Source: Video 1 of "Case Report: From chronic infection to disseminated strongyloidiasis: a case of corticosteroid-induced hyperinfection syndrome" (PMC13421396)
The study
The authors follow a 73-year-old woman with long-standing asthma and long exposure to soil and dust, treated with methylprednisolone and itraconazole for presumed asthma with fungal infection. Her stool, urine and sputum were examined by microscopy for the parasitic nematode Strongyloides stercoralis.

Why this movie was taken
It is part of the record of the direct smear examinations in the hospital laboratory. It is a single light-microscope view with a yellow-green background; no stain or fluorescent marker is stated for this file. The curved, worm-like object near the centre is taken to be the nematode; the other particles are not identified by the paper. The specimen is probably stool, but the file does not say so, and urine or sputum cannot be excluded. The collection date, magnification, frame interval and scale are not given. There are 178 frames.

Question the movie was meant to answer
What does the nematode in the fresh smear look like, and does its posture or position change over time?

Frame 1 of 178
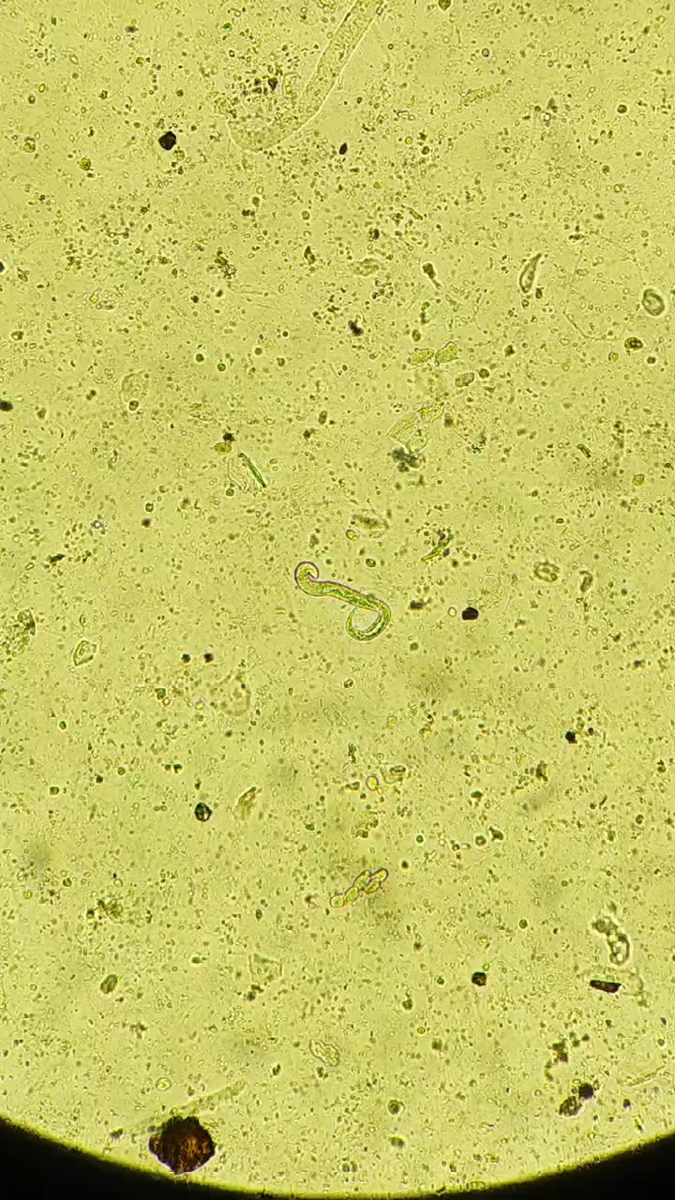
The animal being filmed is a nematode larva, taken to be *Strongyloides stercoralis*, lying unstained among what are probably food residue and microbes. In this species, parasitic females live in the small-intestinal mucosa, and their eggs hatch there, so larvae rather than eggs usually reach the stool. Some larvae can become infective inside the host, re-enter through gut or perianal skin, and travel through the lungs. Corticosteroids such as methylprednisolone can let this autoinfection escalate, probably by weakening eosinophil and type 2 immunity. A direct effect on the larvae has been proposed, but it was not needed for dissemination in dexamethasone-treated marmosets (PMC4287166).

A nematode moves by contracting longitudinal muscle on one side while the other relaxes. Its pressurised body cavity and elastic cuticle supply the opposing force, as it has no circular body-wall muscle. The movie asks whether this larva still makes such bends.

Now the larva holds opposing curves, with a tight hook at one end and an almost closed loop at the other. Its smooth outline suggests an intact cuticle, and the granular interior is probably mostly intestine. Active bending could produce this posture, but so could a resting or dead worm, so one frame cannot establish viability. Its visible body is about 6% as wide as it is long. That is close to the 6.9% given for rhabditiform first-stage larvae of this species and well above 2.8–4.1% for the infective filariform stages (PMC11784425), so a rhabditiform larva is more likely. Pharynx, genital primordium and tail tip are not resolved here, so species and exact stage stay open.

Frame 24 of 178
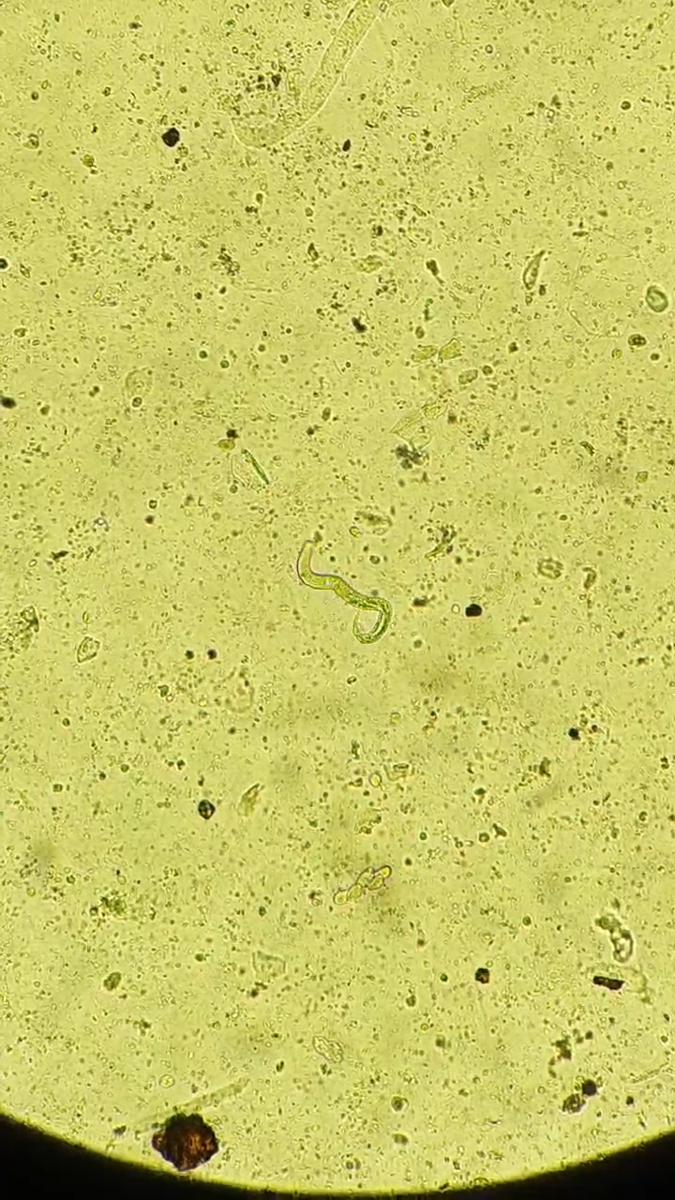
The larva is alive: it unbends one end while the rest of its body stays nearly in place. The tight hook loosens slowly at first, straightening from its tip, and then swings open into a short, shallowly curved arm, whereas the loop at the other end persists. Nearby particles shift only slightly and together, so flow or stage drift cannot explain a bend that opens at one end. This settles the viability question left open by the first frame.

Muscle on the inside of the hook is probably relaxing as muscle on the outside shortens, with elastic recoil of the pressurised body and cuticle helping. In *C. elegans*, acetylcholine excites one side while GABA relaxes the other; similar wiring is likely here.

Moving one end independently resembles head probing, and the anatomy now leans the same way. This end is clearer inside and ends at a small pale gap, about 30% of the visible length from the tip, behind which the coarse granules begin. Rhabditiform larvae of *Strongyloides* have a pharynx about 30% of body length and a genital primordium halfway along (PMC11784425), so the gap better fits the pharynx–intestine junction of a head end than the primordium. The pharynx itself is still not resolved. The larva has changed posture without yet travelling.

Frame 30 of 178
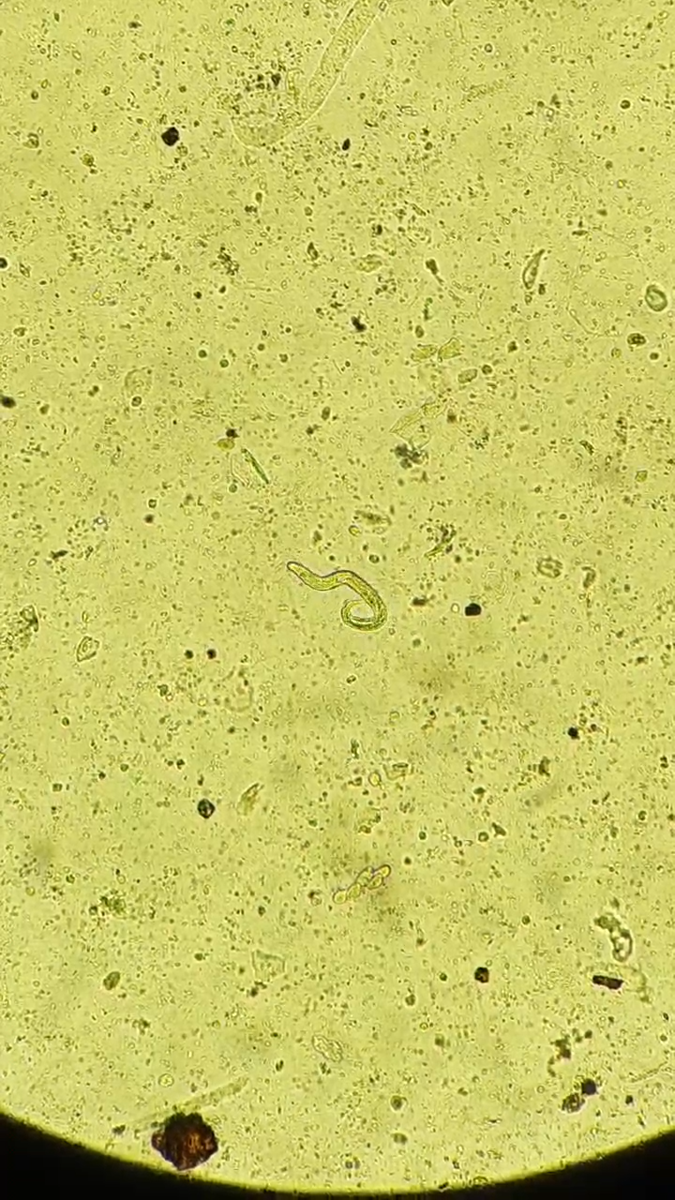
The larva is now bending along most of its length, not just at one end. Its free arm keeps swinging outward, quickly at first and then more slowly. The sharpest event is at the other end: between frames 25 and 27 the loop snaps up toward the midbody, fast enough to blur, and rolls into a flatter, tighter curl. As it does, the midbody straightens into the coil and arches more strongly just behind the pale gap. Neighbouring particles hold their places, so the larva's own muscles are reshaping it.

The arch and curl bend the same way, so contraction has probably spread along one side of the rear half while muscle on the opposite side lengthens. This fits coordinated motor control between body regions. The arch stays just behind the pale gap, and the opposite bend stays just in front of it, so no bend clearly travels along the body here.

The front third is drawn back toward the coil by about one body width while the coil moves up toward it. The two ends mostly draw together, so the larva makes little headway. Thin fluid may give its bends little to push against, or it may be coiling rather than crawling. The free end looks blunt and clear and the coiled end narrower, which further favours the free end being the head.

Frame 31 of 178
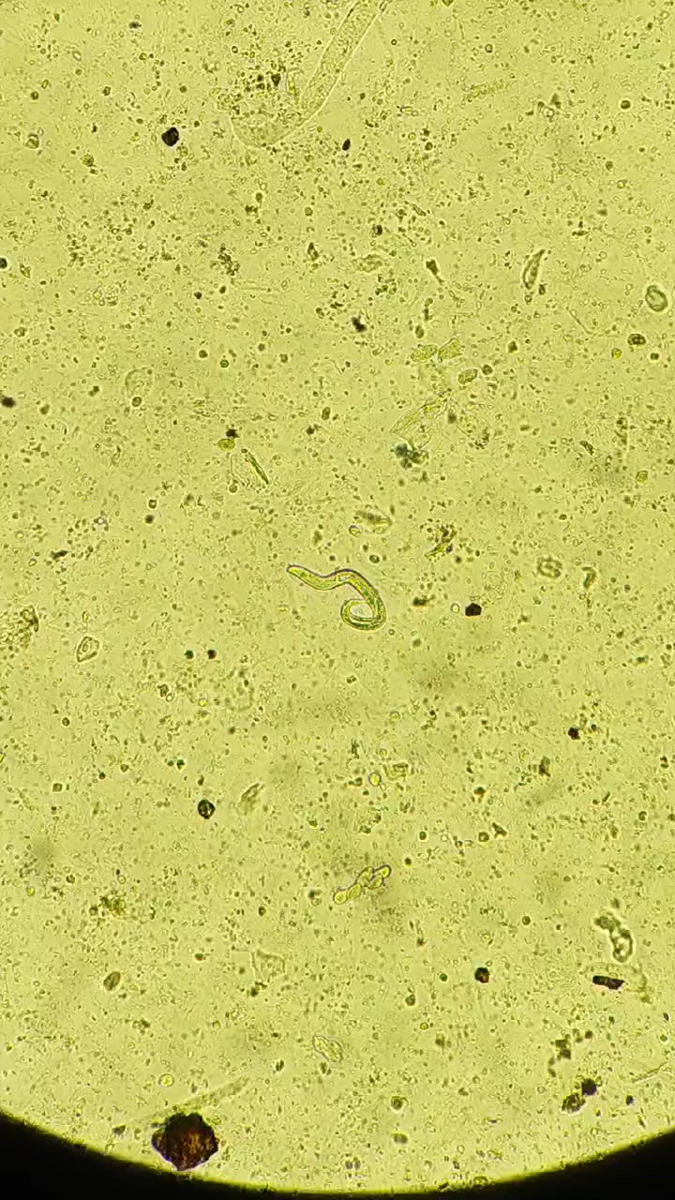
The larva keeps moving through this single-frame step. Its free tip swings on toward the coil by about a quarter of a body width, and the pale gap at the arch slides slightly further back toward the coil, while the particles around it stay put. The step is at least as large as those just before it, so the outward swing has passed directly into a sweep toward the other side, without a pause.

Muscle on the coil-facing side of the free arm is probably taking over from the side that held the earlier hook, while the midbody arch and the curl keep their tone. A relaxed worm would not carry its arm on like this, so the movement is most likely muscle-driven.

The interior looks crisper mainly because the image sharpened, so this is not a tissue change. The pale gap keeps its place along the body as the bends change, which favours a real internal boundary over refraction at the bend. The larva's stage is still not proven by it.

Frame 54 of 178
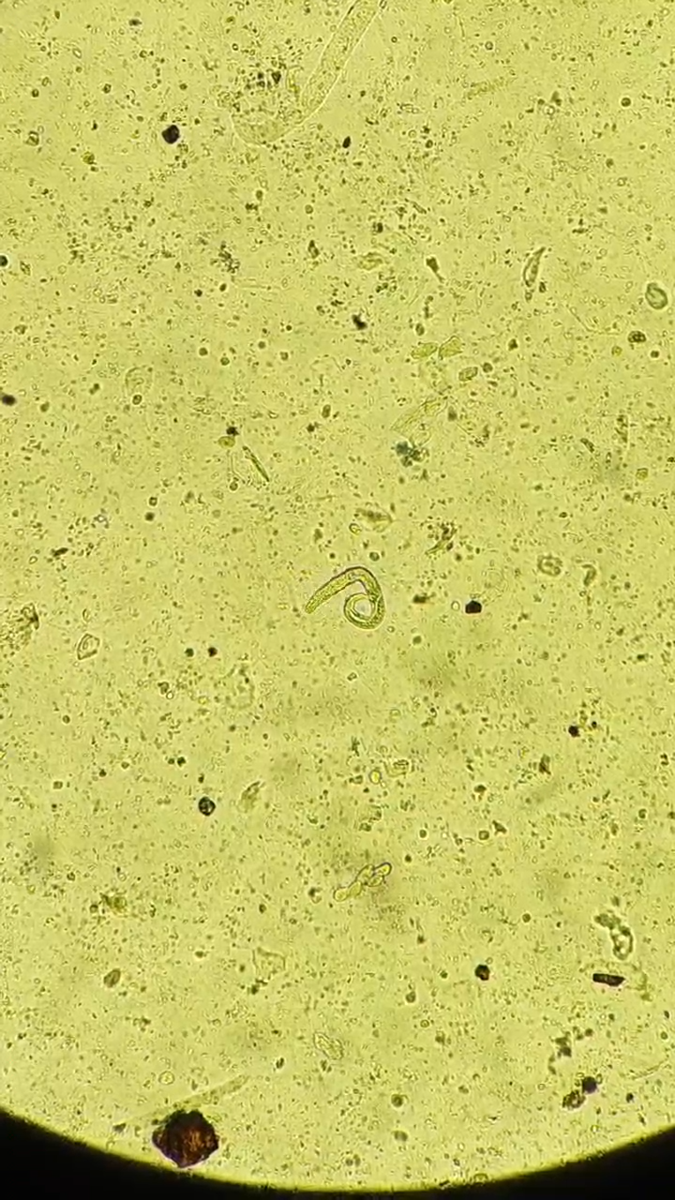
The larva carries its free end through straight and into a bend on the opposite side, completing the changeover that began when the hook opened. The shallow counter-curve in this arm flattens first, and then the tip sweeps steadily toward the coil, covering nearly four body widths in all. Surrounding particles stay put, so the larva's own muscle drives the sweep.

Nearly the whole body now curves one way, with a sharper arch at the midbody and the other end rolled into a rounder ring whose tapered tip meets or crosses the body. The front of the larva is also drawn slightly further toward the ring. Muscle along the inner side is probably contracted for most of its length. That leaves no opposing bends to push against the fluid, which would explain why the larva stays in place.

In *C. elegans*, deep same-side bends can reorient the animal. A turn is possible here, but the larva has not moved off in a new direction, and coiling in thin fluid fits equally well.

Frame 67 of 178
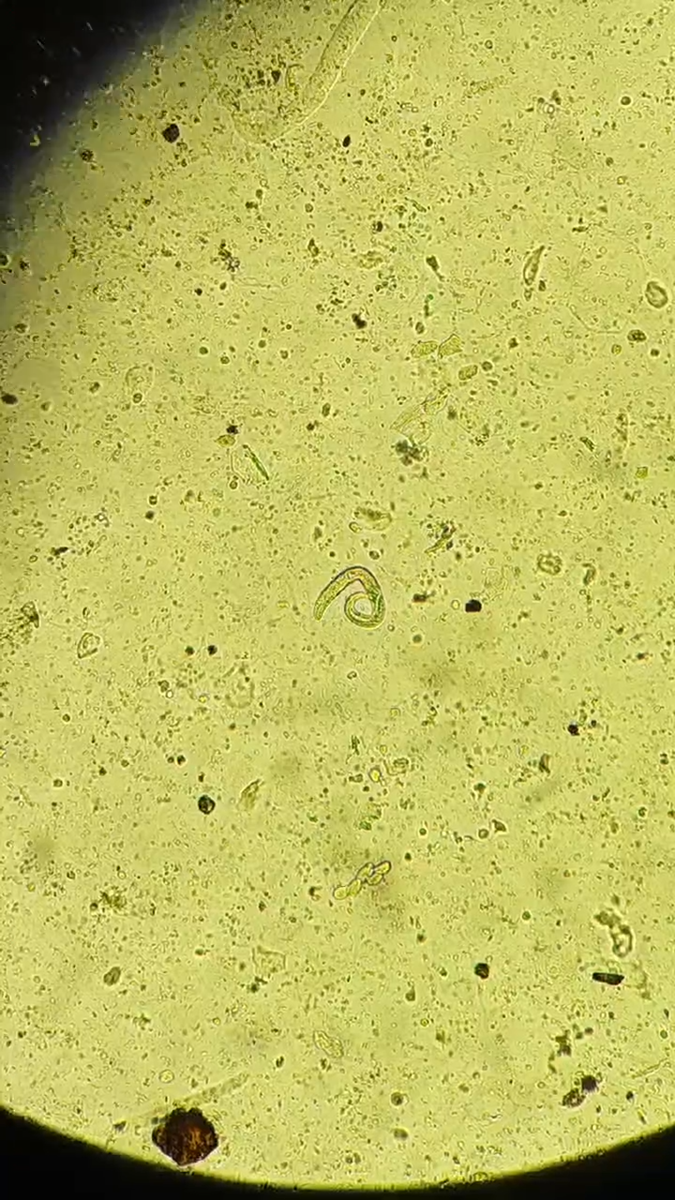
The larva keeps deepening its same-side bend, but more slowly than before. Its free tip travels about one more body width toward the coil, most of it by frame 60, and the arm curves inward, narrowing the hook at the midbody. The opposite end stays rolled in its ring, and nearby particles hold their places, so the change comes from the larva itself.

Inner-side muscle in the free arm is probably still shortening, in a graded way, while muscle around the ring holds its tone. Bending further from straight should strain the cuticle, so passive recoil is a less likely driver, although the larva's relaxed shape is unknown.

The midbody arch stays in almost the same part of the body rather than passing along it. This interval therefore shows local tightening of a held coil, with no visible travelling wave, and that fits the lack of headway. The darkening corner and the fringes inside the body come from a shift in viewing alignment, so they do not indicate tissue change.

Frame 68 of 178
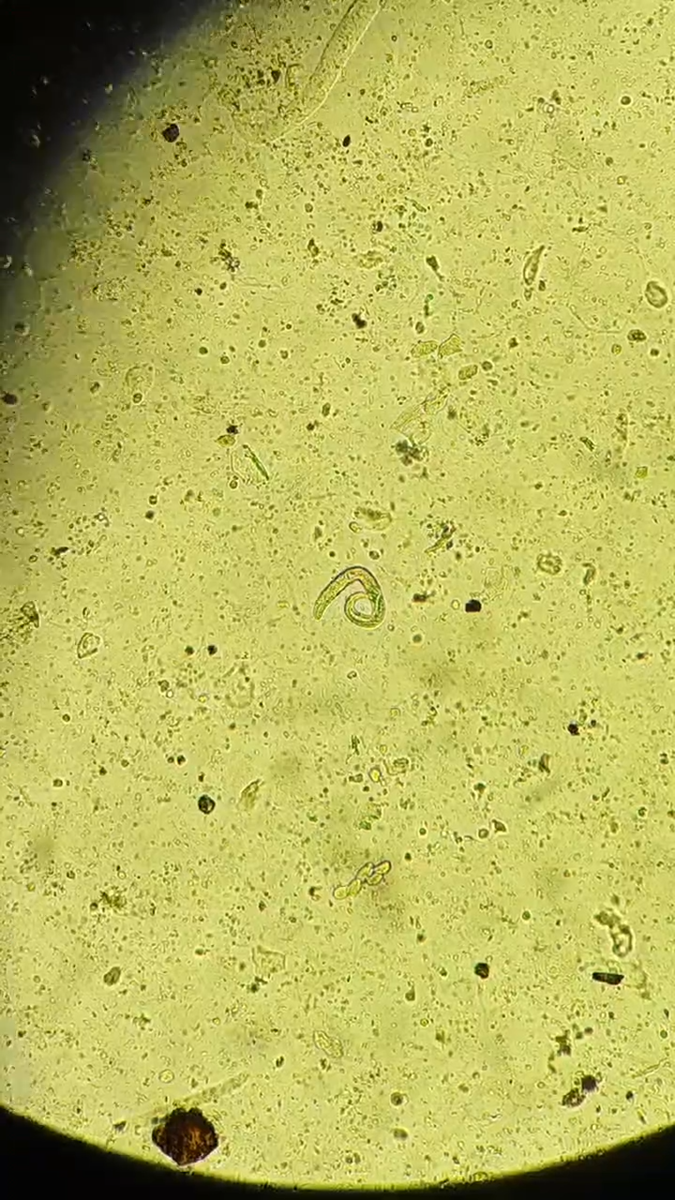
The larva does not visibly change over this single-frame step. Its free arm, midbody arch and ringed end keep the same shape and place, and the neighbouring particles stay where they were. The only clear difference is the dark edge spreading further over the field, which comes from the viewing alignment and says nothing about the worm.

The slow tightening reported up to frame 67 neither continues measurably nor reverses here. Because that movement was already gentle, one more frame of it could be too small to see, so this is not evidence that the larva has stopped. Inner-side muscle is probably still holding tone along the coil, but stillness this brief cannot separate an active hold from a passively kept shape. The evidence that the larva is alive still rests on its earlier bending.

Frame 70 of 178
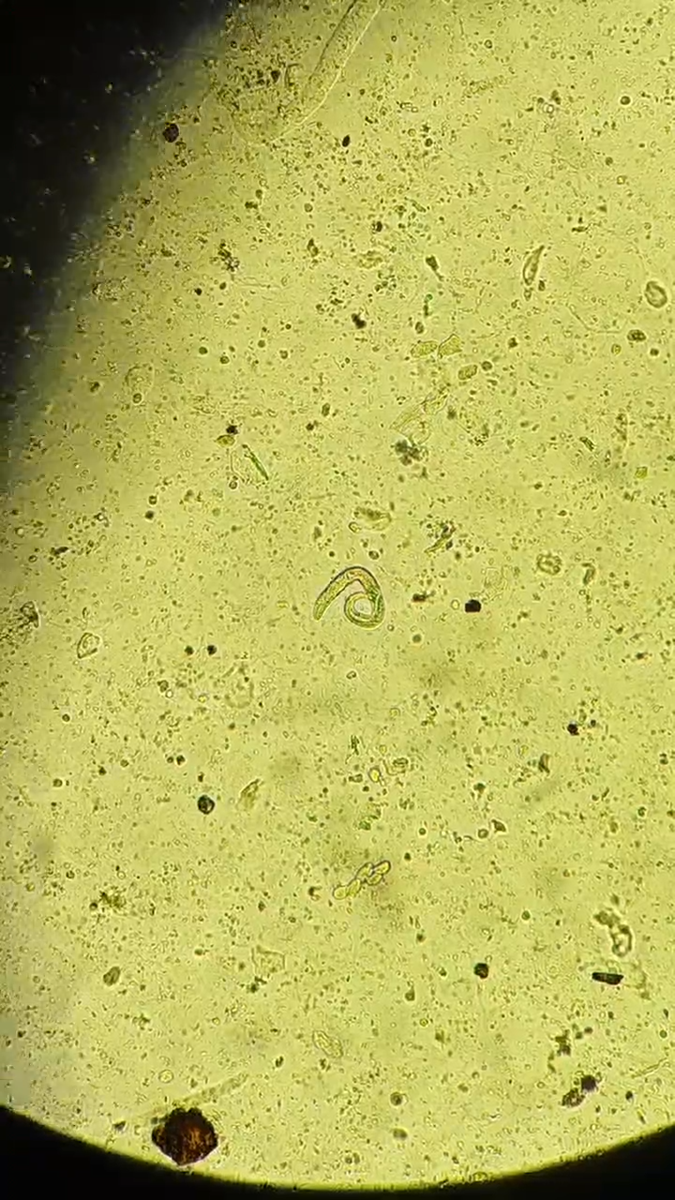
The larva's coil is almost unchanged. Its midbody arch and ringed end keep the same shape and place beside particles that also stay put, and the free arm shifts toward the coil by less than a tenth of a body width. That is in line with the slow closing seen up to frame 67, but too small to count as a new stroke. The larva may be near the end of its bend, with inner-side muscle holding a nearly steady length, or it may still be closing very slowly.

So brief a hold does not suggest the larva is failing. Whether muscle tone or passive stiffness keeps the coil closed cannot be told until the larva moves more clearly. The spreading dark margin is a viewing-alignment effect that has not reached the worm.

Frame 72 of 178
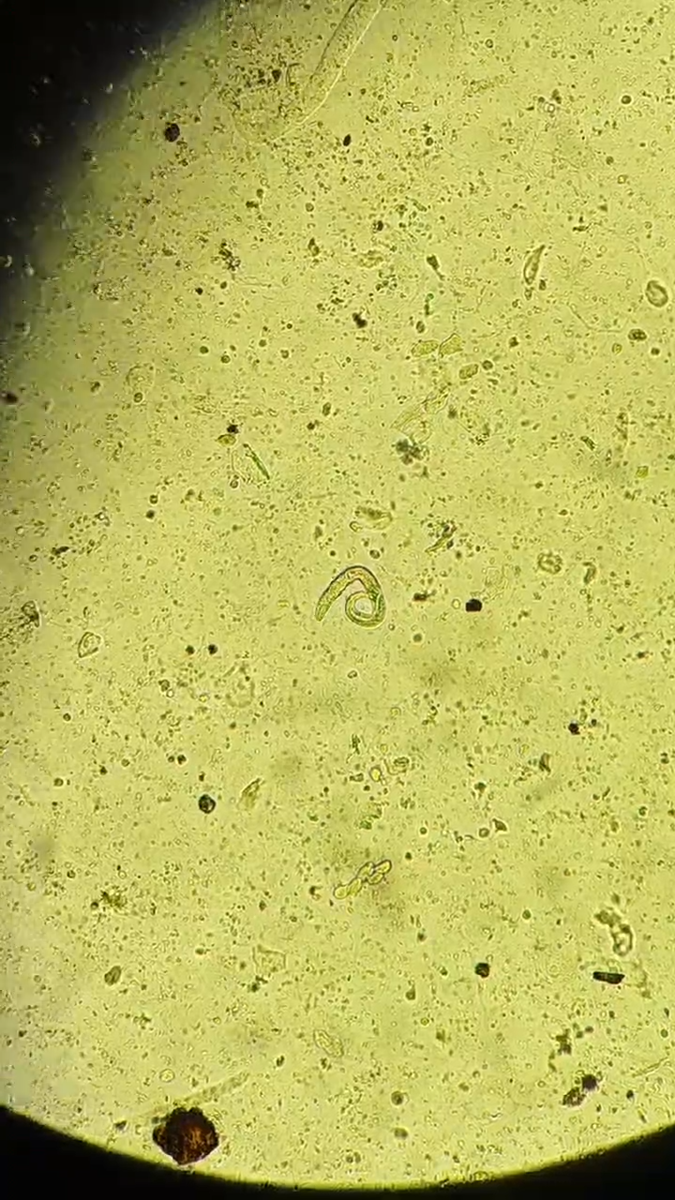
The larva resumes closing its hook, by a small amount. The free arm edges toward the coil by about a sixth of a body width, while the midbody arch and the ringed end keep their shape. The worm and the particles share a tiny shift of the whole view, but the arm moves beyond that shared shift, so the larva itself is bending.

This small step fits inner-side muscle shortening again in the outer part of the free arm, after the near-hold of the previous frames. A body resting passively in the coil would not be expected to bend itself further, although one small step cannot exclude slow elastic settling. The stillness before it is therefore better read as a slow phase of the closing than as its end. The dark margin is now retreating, which again reflects viewing alignment.

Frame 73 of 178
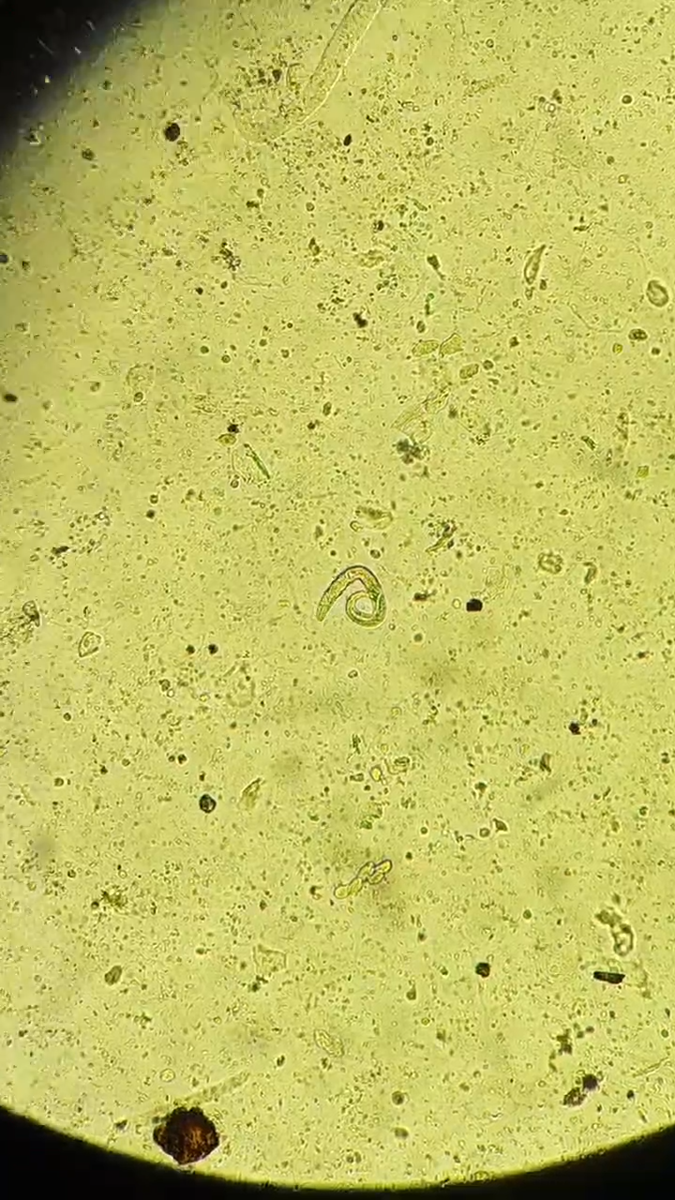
The larva closes its hook very slightly further in this single-frame step. The free arm moves toward the coil by less than a tenth of a body width, in the same direction as the small step just before, while the midbody arch and ringed end keep their place among the particles. The hook has not started to reopen.

Inner-side muscle in the free arm is probably still shortening, slowly. The particles newly visible beyond the worm were uncovered as the dark margin retreated with the viewing alignment; they did not flow in, so there is no sign of a current that could be pushing the arm or holding the larva.

